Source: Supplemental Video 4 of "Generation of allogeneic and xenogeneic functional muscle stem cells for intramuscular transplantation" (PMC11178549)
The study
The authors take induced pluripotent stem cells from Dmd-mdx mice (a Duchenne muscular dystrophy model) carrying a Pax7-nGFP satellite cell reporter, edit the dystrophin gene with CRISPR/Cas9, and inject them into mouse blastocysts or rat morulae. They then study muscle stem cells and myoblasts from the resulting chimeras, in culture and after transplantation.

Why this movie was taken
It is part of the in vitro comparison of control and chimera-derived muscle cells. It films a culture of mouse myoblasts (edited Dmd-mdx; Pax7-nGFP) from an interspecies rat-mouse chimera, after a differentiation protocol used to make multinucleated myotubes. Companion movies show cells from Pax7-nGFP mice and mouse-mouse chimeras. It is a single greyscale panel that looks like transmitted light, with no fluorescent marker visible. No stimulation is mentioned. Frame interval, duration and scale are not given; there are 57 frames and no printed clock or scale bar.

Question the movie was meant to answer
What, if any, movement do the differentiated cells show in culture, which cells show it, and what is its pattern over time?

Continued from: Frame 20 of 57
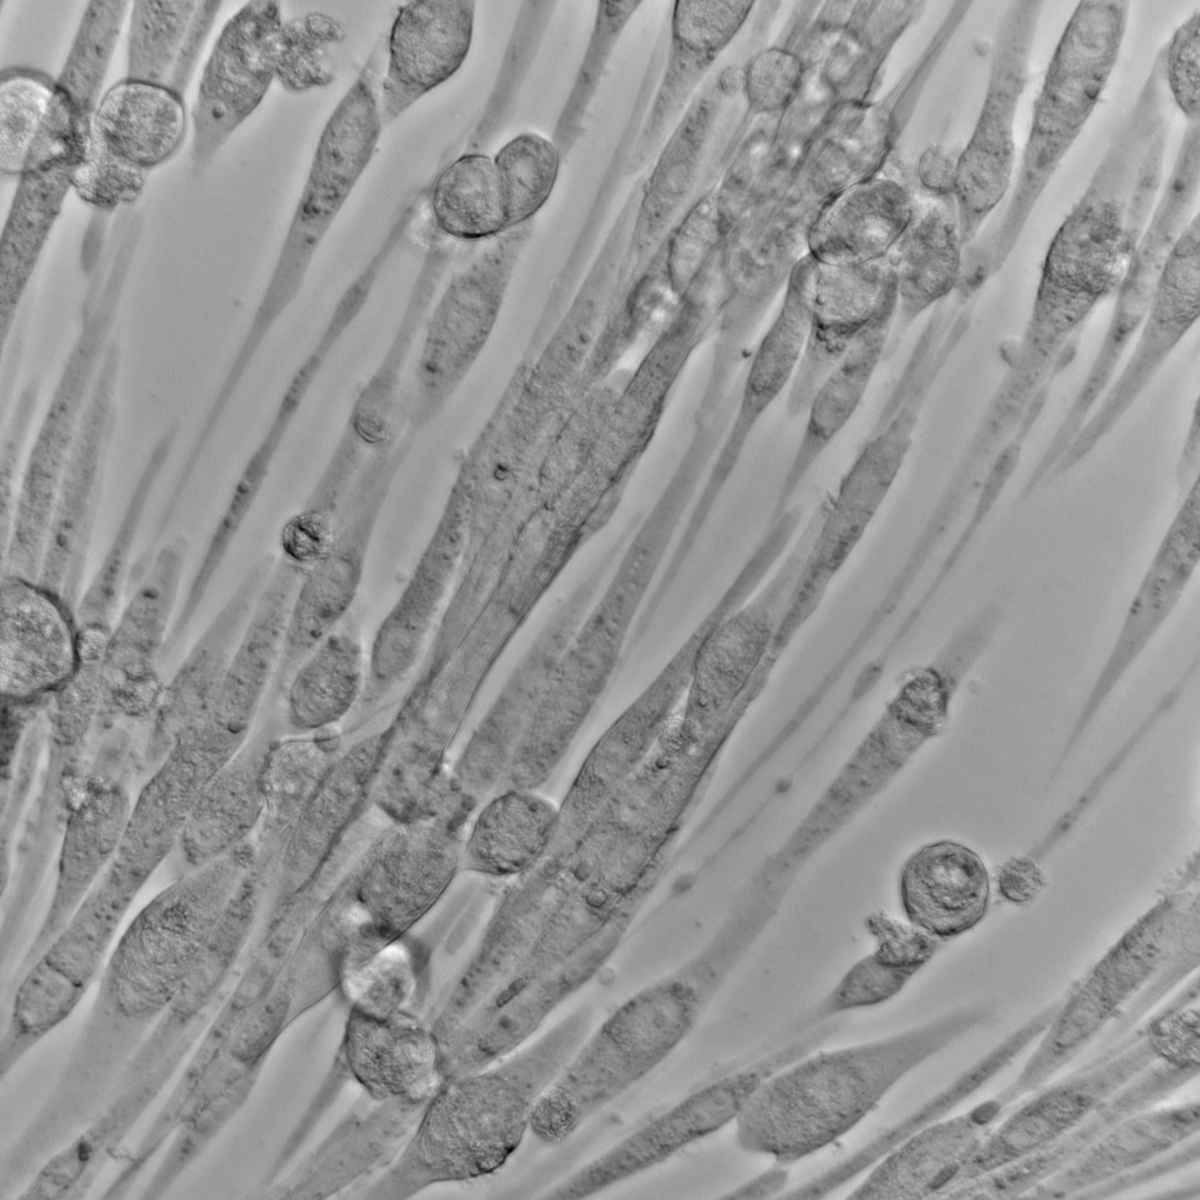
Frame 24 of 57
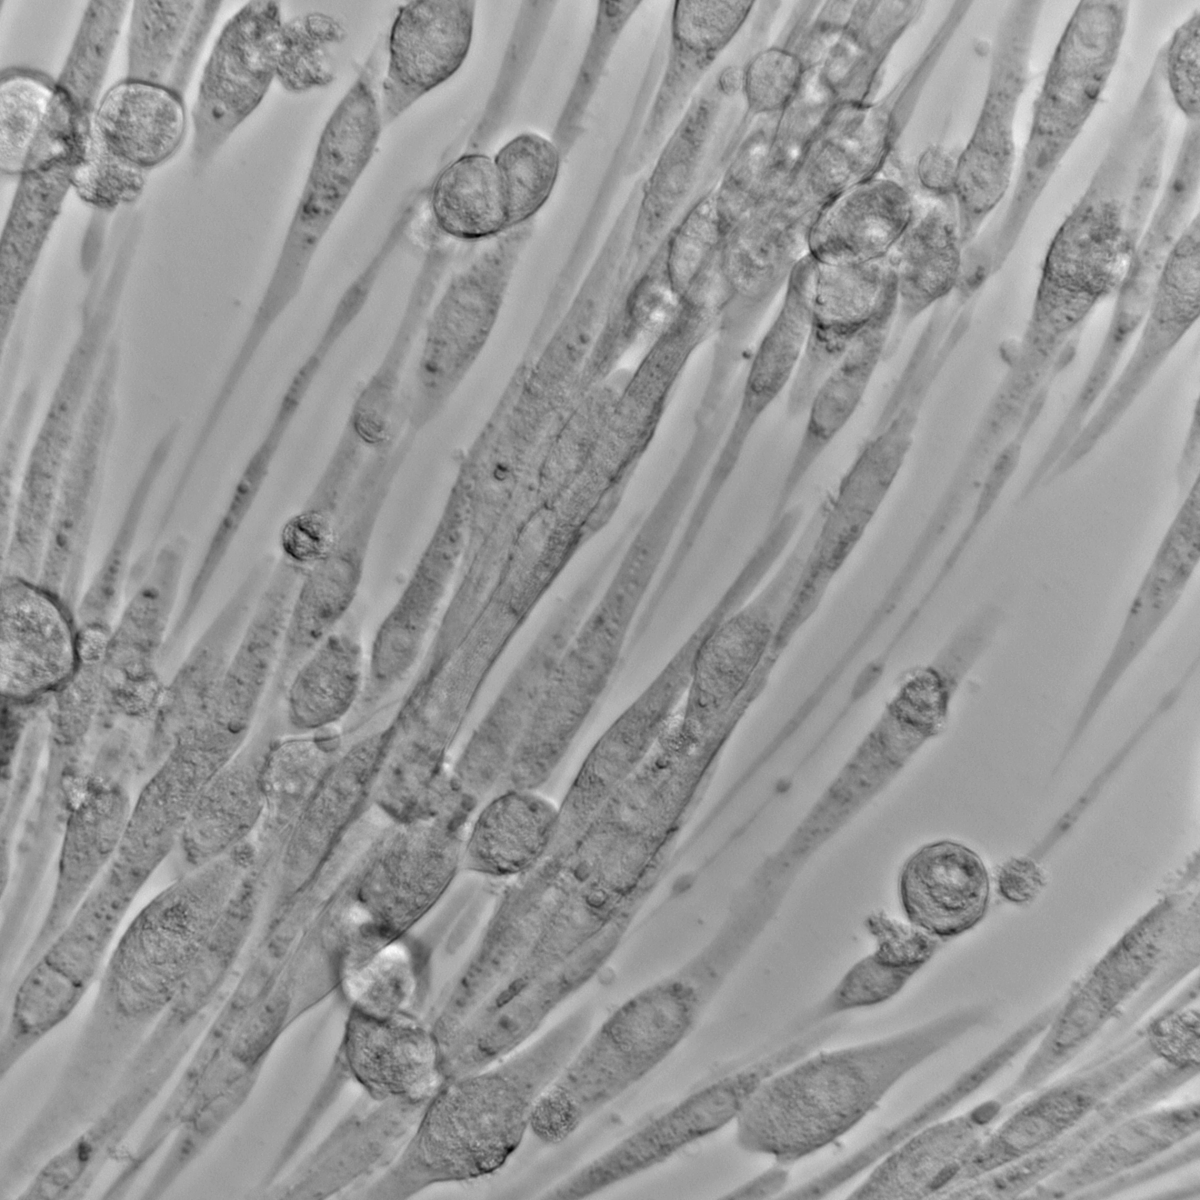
The active myotube is now twitching in quick succession, without the long pause seen earlier. At 20, 22 and 24 both ends are drawn inward: the attached material near the lower end spreads and slides up the axis, while the upper clump slides down toward it. At 21 and 23 the two ends are apart again and the lower material is compact. Ends that approach each other show that the spread posture is the shortened one, produced by actomyosin pull, and the compact one is relaxed or nearly so. Calcium is probably released and cleared each time, although it is not measured.

The upper clump is a little smeared at 20 and sharper at 24, but it is displaced by a similar amount in both, so the difference is the moment of capture rather than separate behaviour of the ends. The alternation may reflect where sampling catches faster beats, so it gives no true rate.

Neighbouring tubes and spindle cells remain still, so activity stays local even during sustained beating.

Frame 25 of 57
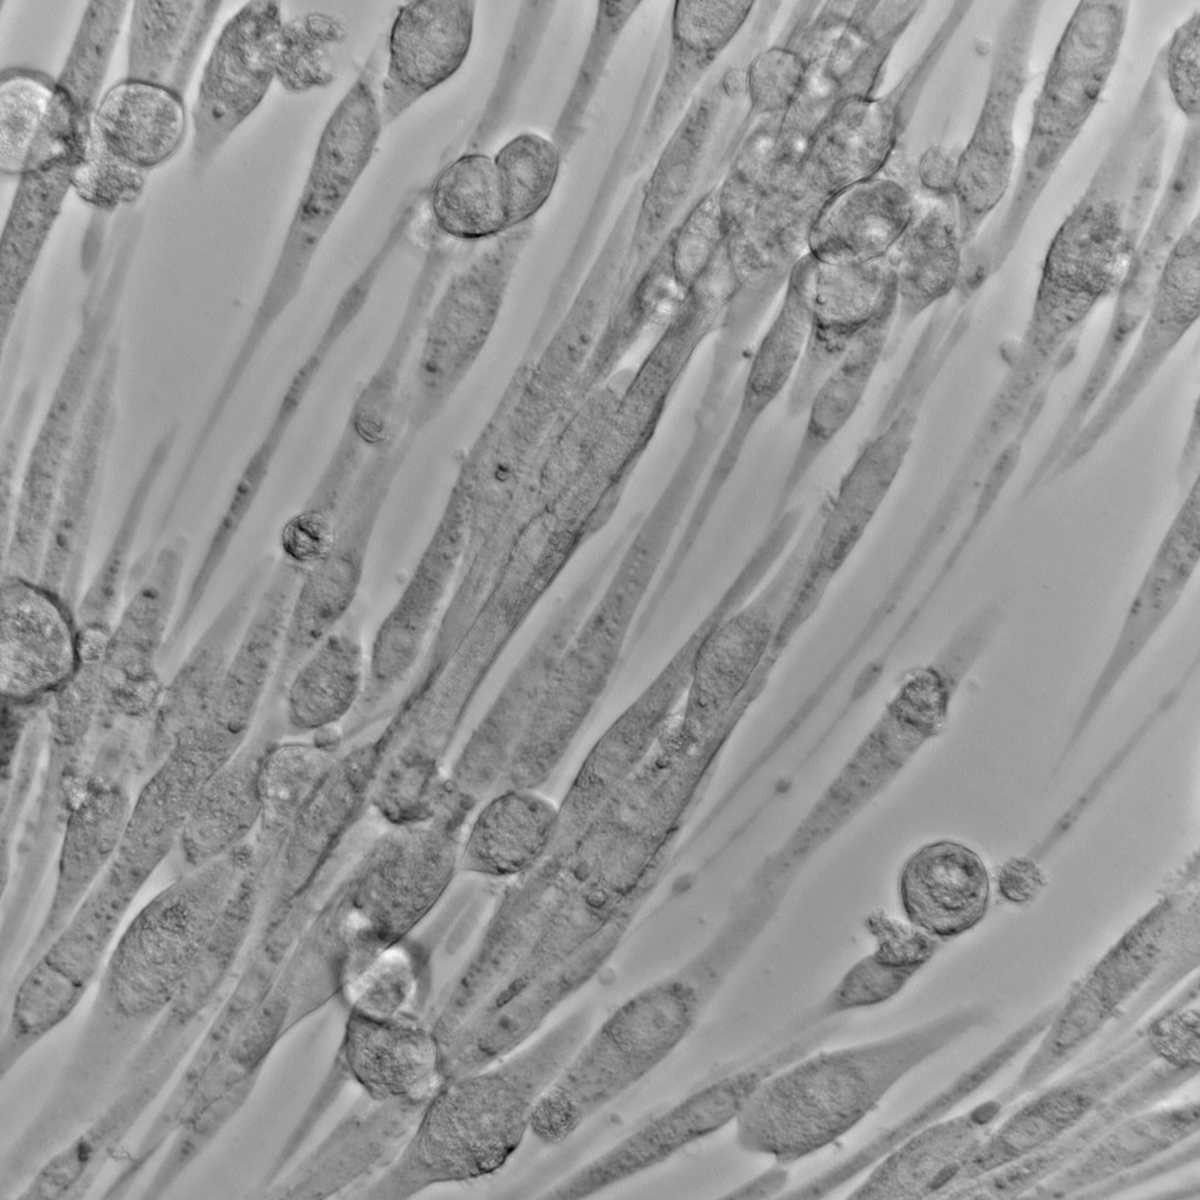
The active myotube relaxes over this step, completing another cycle of its rapid twitching. The cell material attached to its lower part goes from spread out to compact and moves down the axis, while the upper clump, from the refractile cell at its near edge to its far tip along the strand, moves the opposite way. Both ends moving outward fits a tube lengthening as calcium is pumped back into the sarcoplasmic reticulum and the stretched attachments recoil, although calcium is not measured.

Relaxation is not quite complete: the lower end still sits about a quarter to a third of a full stroke inward of its earlier resting place. This frame may have caught the tail of the relaxation, or the tube may be holding some shortening between beats.

The large rounded cells on the clump's flank barely move, so only cells lying along the strand are dragged. A pale rounded cell beside the lower bundle moves as far as the attached material and regains its outline, so it is probably being carried too. The other tubes in the bundle and the spindle cells stay still.

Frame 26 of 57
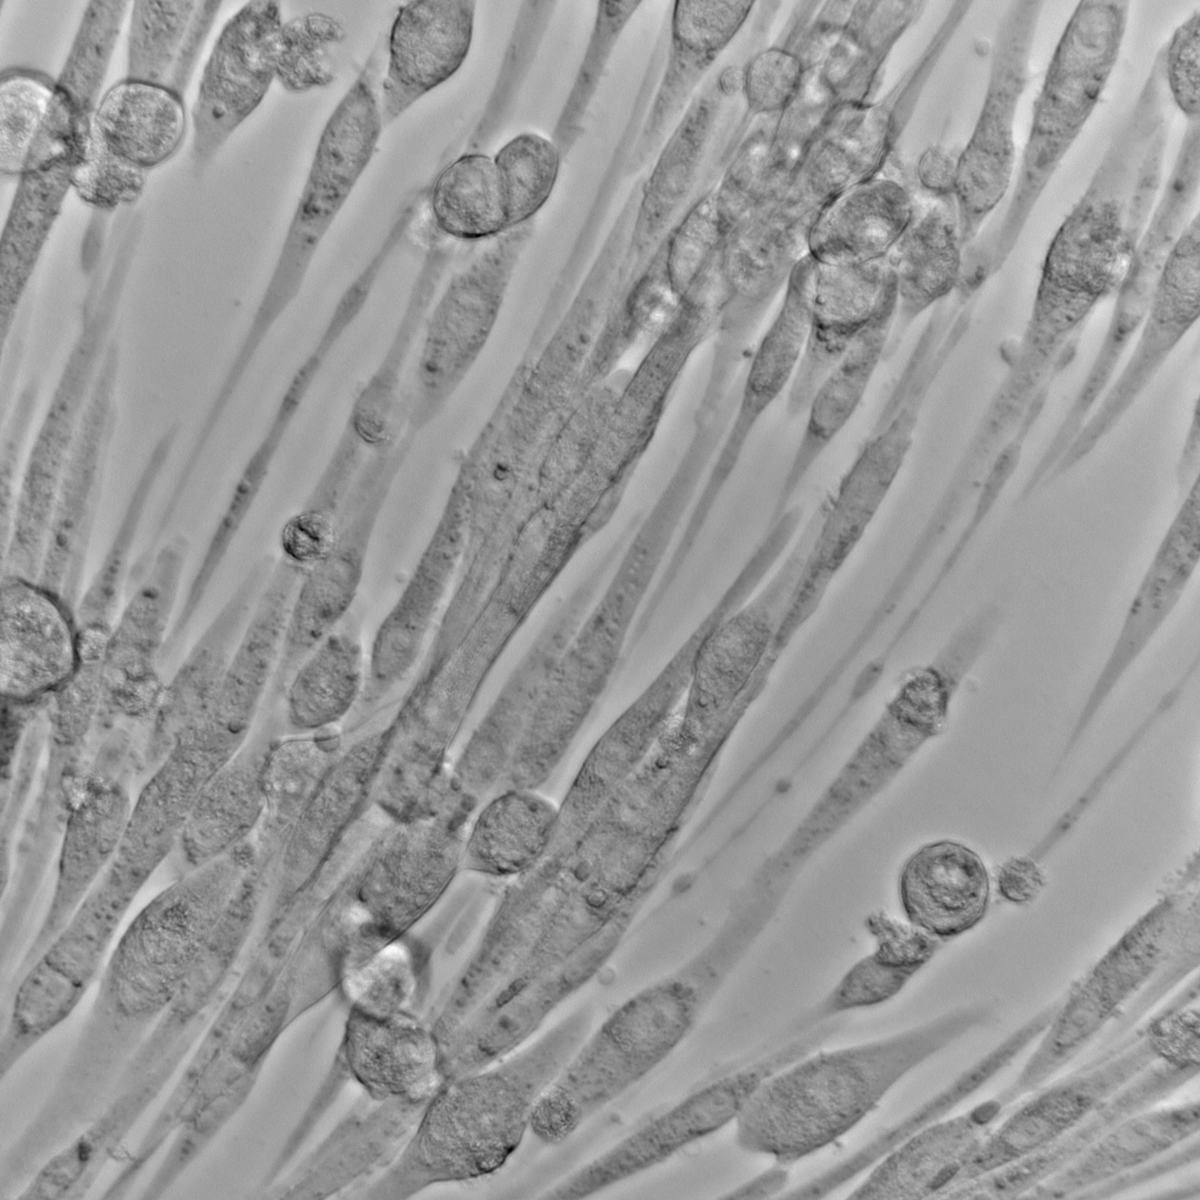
The active myotube shortens again, starting another twitch straight after the relaxation at frame 25. The cell material attached to its lower part spreads out and moves up the axis, with the cell body below it, while the upper clump moves down the axis. Material on the strand moves inward by an amount that falls to almost nothing near the middle of its length, as expected if one tube shortens toward its own centre. Between the two ends the strand loses roughly 6% of its length relative to rest.

The tube lying against its flank in the bundle is pushed slightly sideways, without moving along its own axis. This probably means the contracting tube thickens as it shortens, while its neighbour stays passive.

Calcium has probably been released again, letting myosin pull the ends together, although calcium is not measured. Drift cannot produce opposite movements at the two ends, and the graded pattern favours one tube, though several linked tubes remain possible.

The pale rounded cell beside the lower bundle is carried up the axis and loses the outline it had just regained. The clump's flank and the other myotubes stay still, so the contraction remains local.

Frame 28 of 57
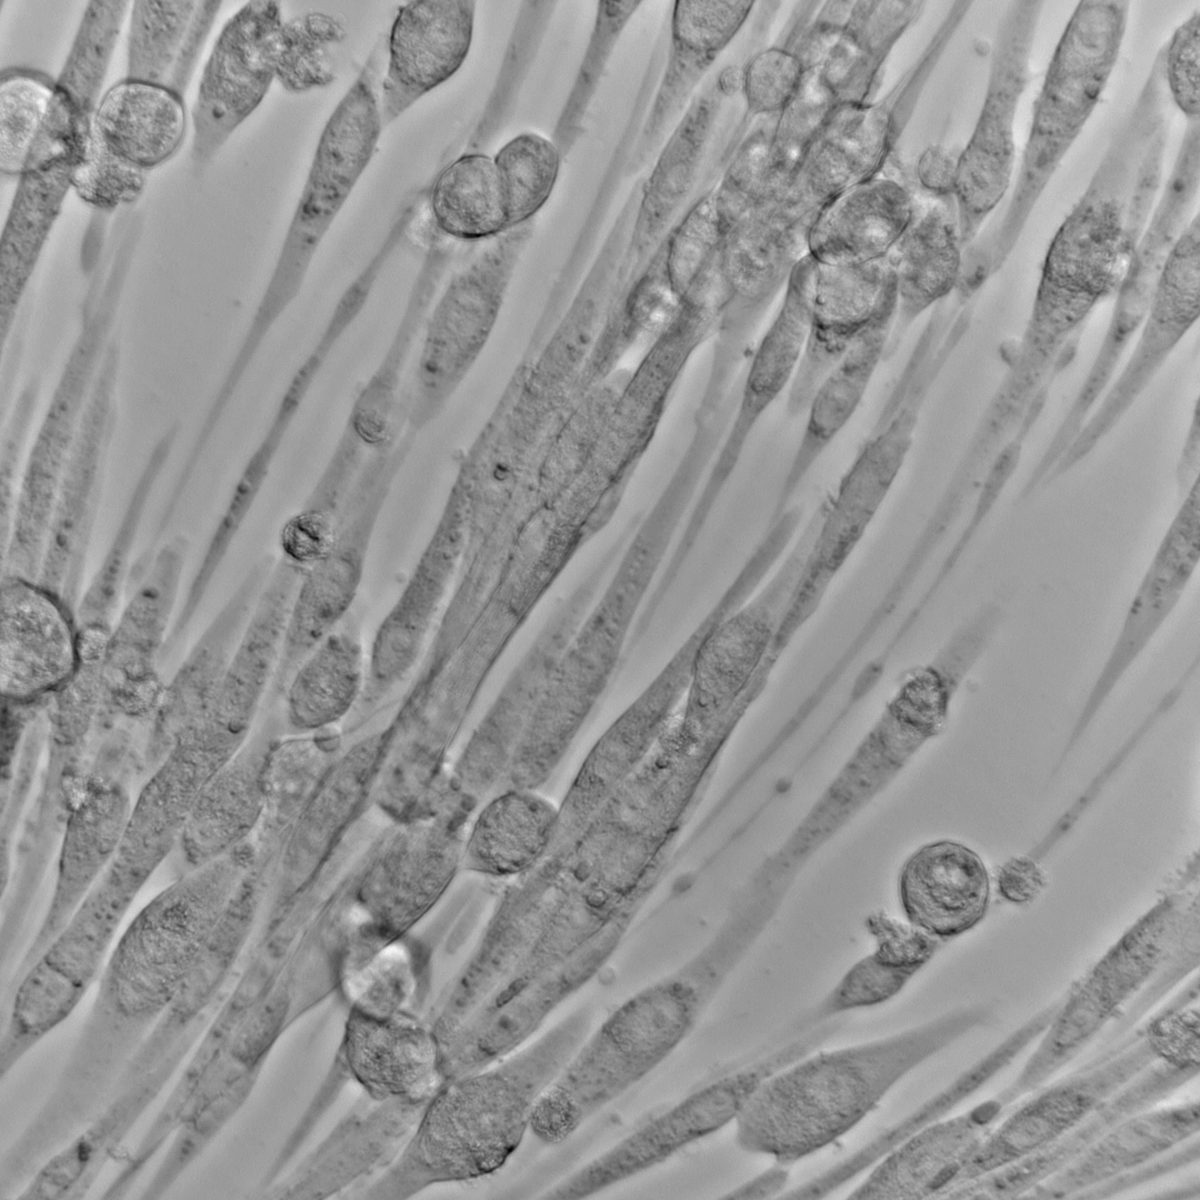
The active myotube completes another full cycle, lengthening at frame 27 and shortening again by 28. At 27 the ends are apart and the attached lower material is compact; by 28 both ends are drawn inward almost as far as at 26, but the lower material is still smeared, so 28 probably catches the lower end a little before full shortening.

The shortened posture has now recurred at 20, 22, 24, 26 and 28 and the relaxed one in between. The stage caught has shifted slowly: the upper end has gone a little farther inward at successive shortened frames, and the lower end has recovered a little less at successive relaxed ones. That gradual shift suggests a fairly regular beat lasting slightly more than two frames, although a faster beat sampled sparsely would look the same. A self-resetting membrane could pace it, with calcium released and recovered each cycle, although this is inferred.

The lower end's incomplete recovery may be only this shift, or some shortening may be building up between beats; a strong contracture is excluded. Other myotubes and spindle cells remain still, so the rhythm is not recruiting them.

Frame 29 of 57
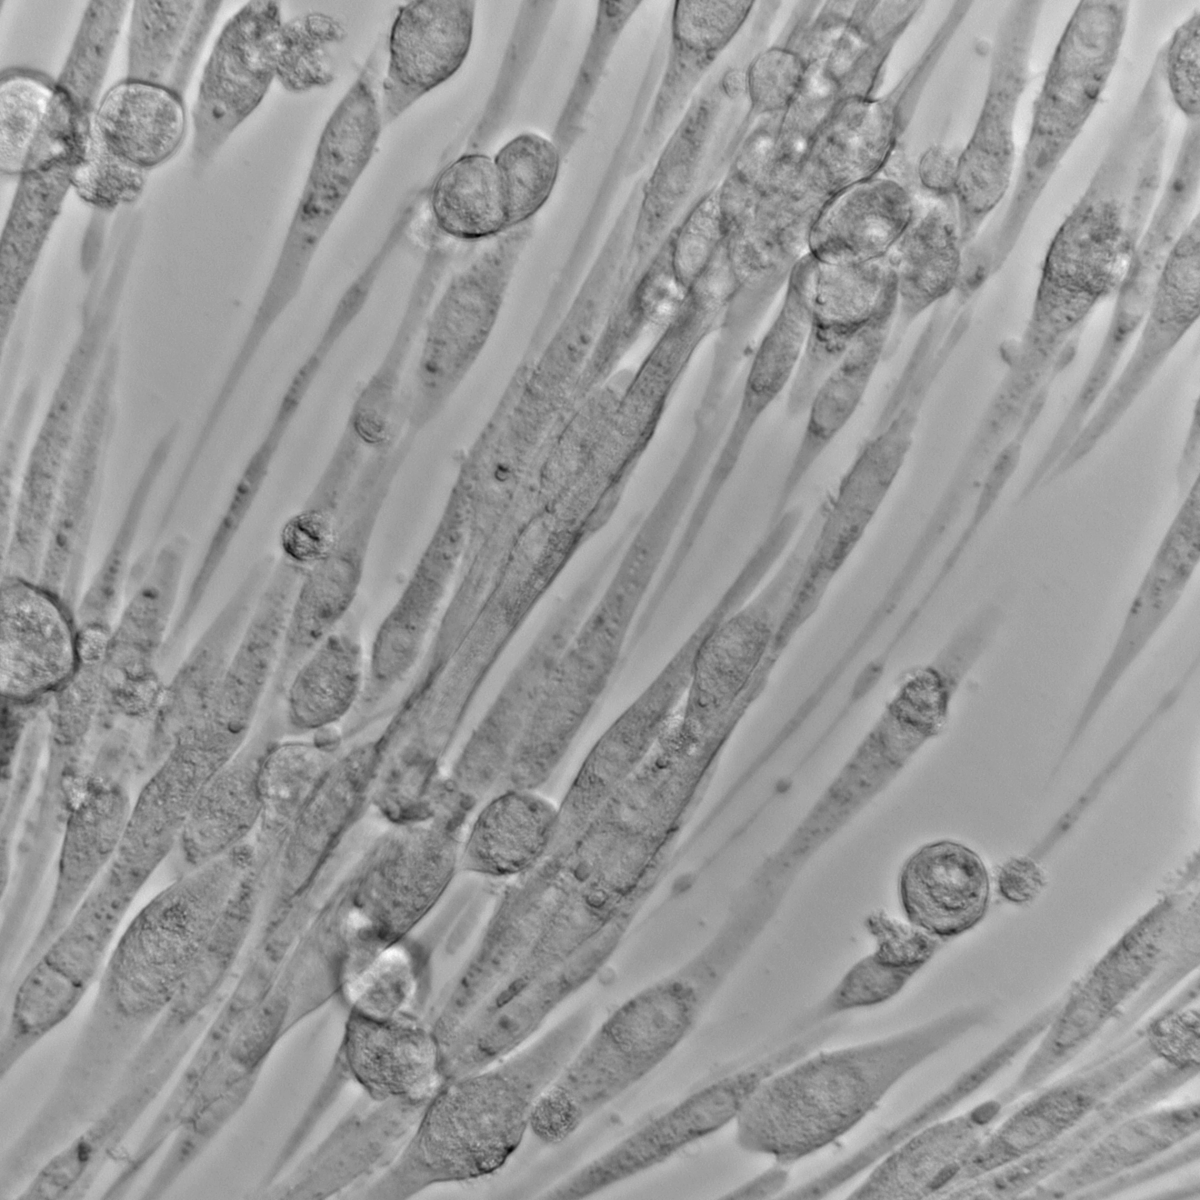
The active myotube relaxes and lengthens again, continuing the alternation on schedule. The upper cells riding on it, including the small refractile cell where the bundle meets the clump, move outward along its axis. At the lower end, the attached cell material draws back the other way and becomes more compact, but it is still partly smeared and not yet as far out as at 27, so relaxation there is probably unfinished. The tube's outer edge near the upper end, broken into small dark folds at 28, is smoother and straighter at 29. That is expected if surface membrane wrinkled by shortening is pulled taut, though a small focus change could contribute.

The displacement reaches well up into the clump along the strand's line, while the large rounded cells on its flank hold still. The tube therefore probably extends beneath the clump and carries those cells passively. Calcium reuptake would let myosin release and elastic attachments restore length, although neither is measured. Myotubes alongside remain still, so close contact is still not enough to recruit them.

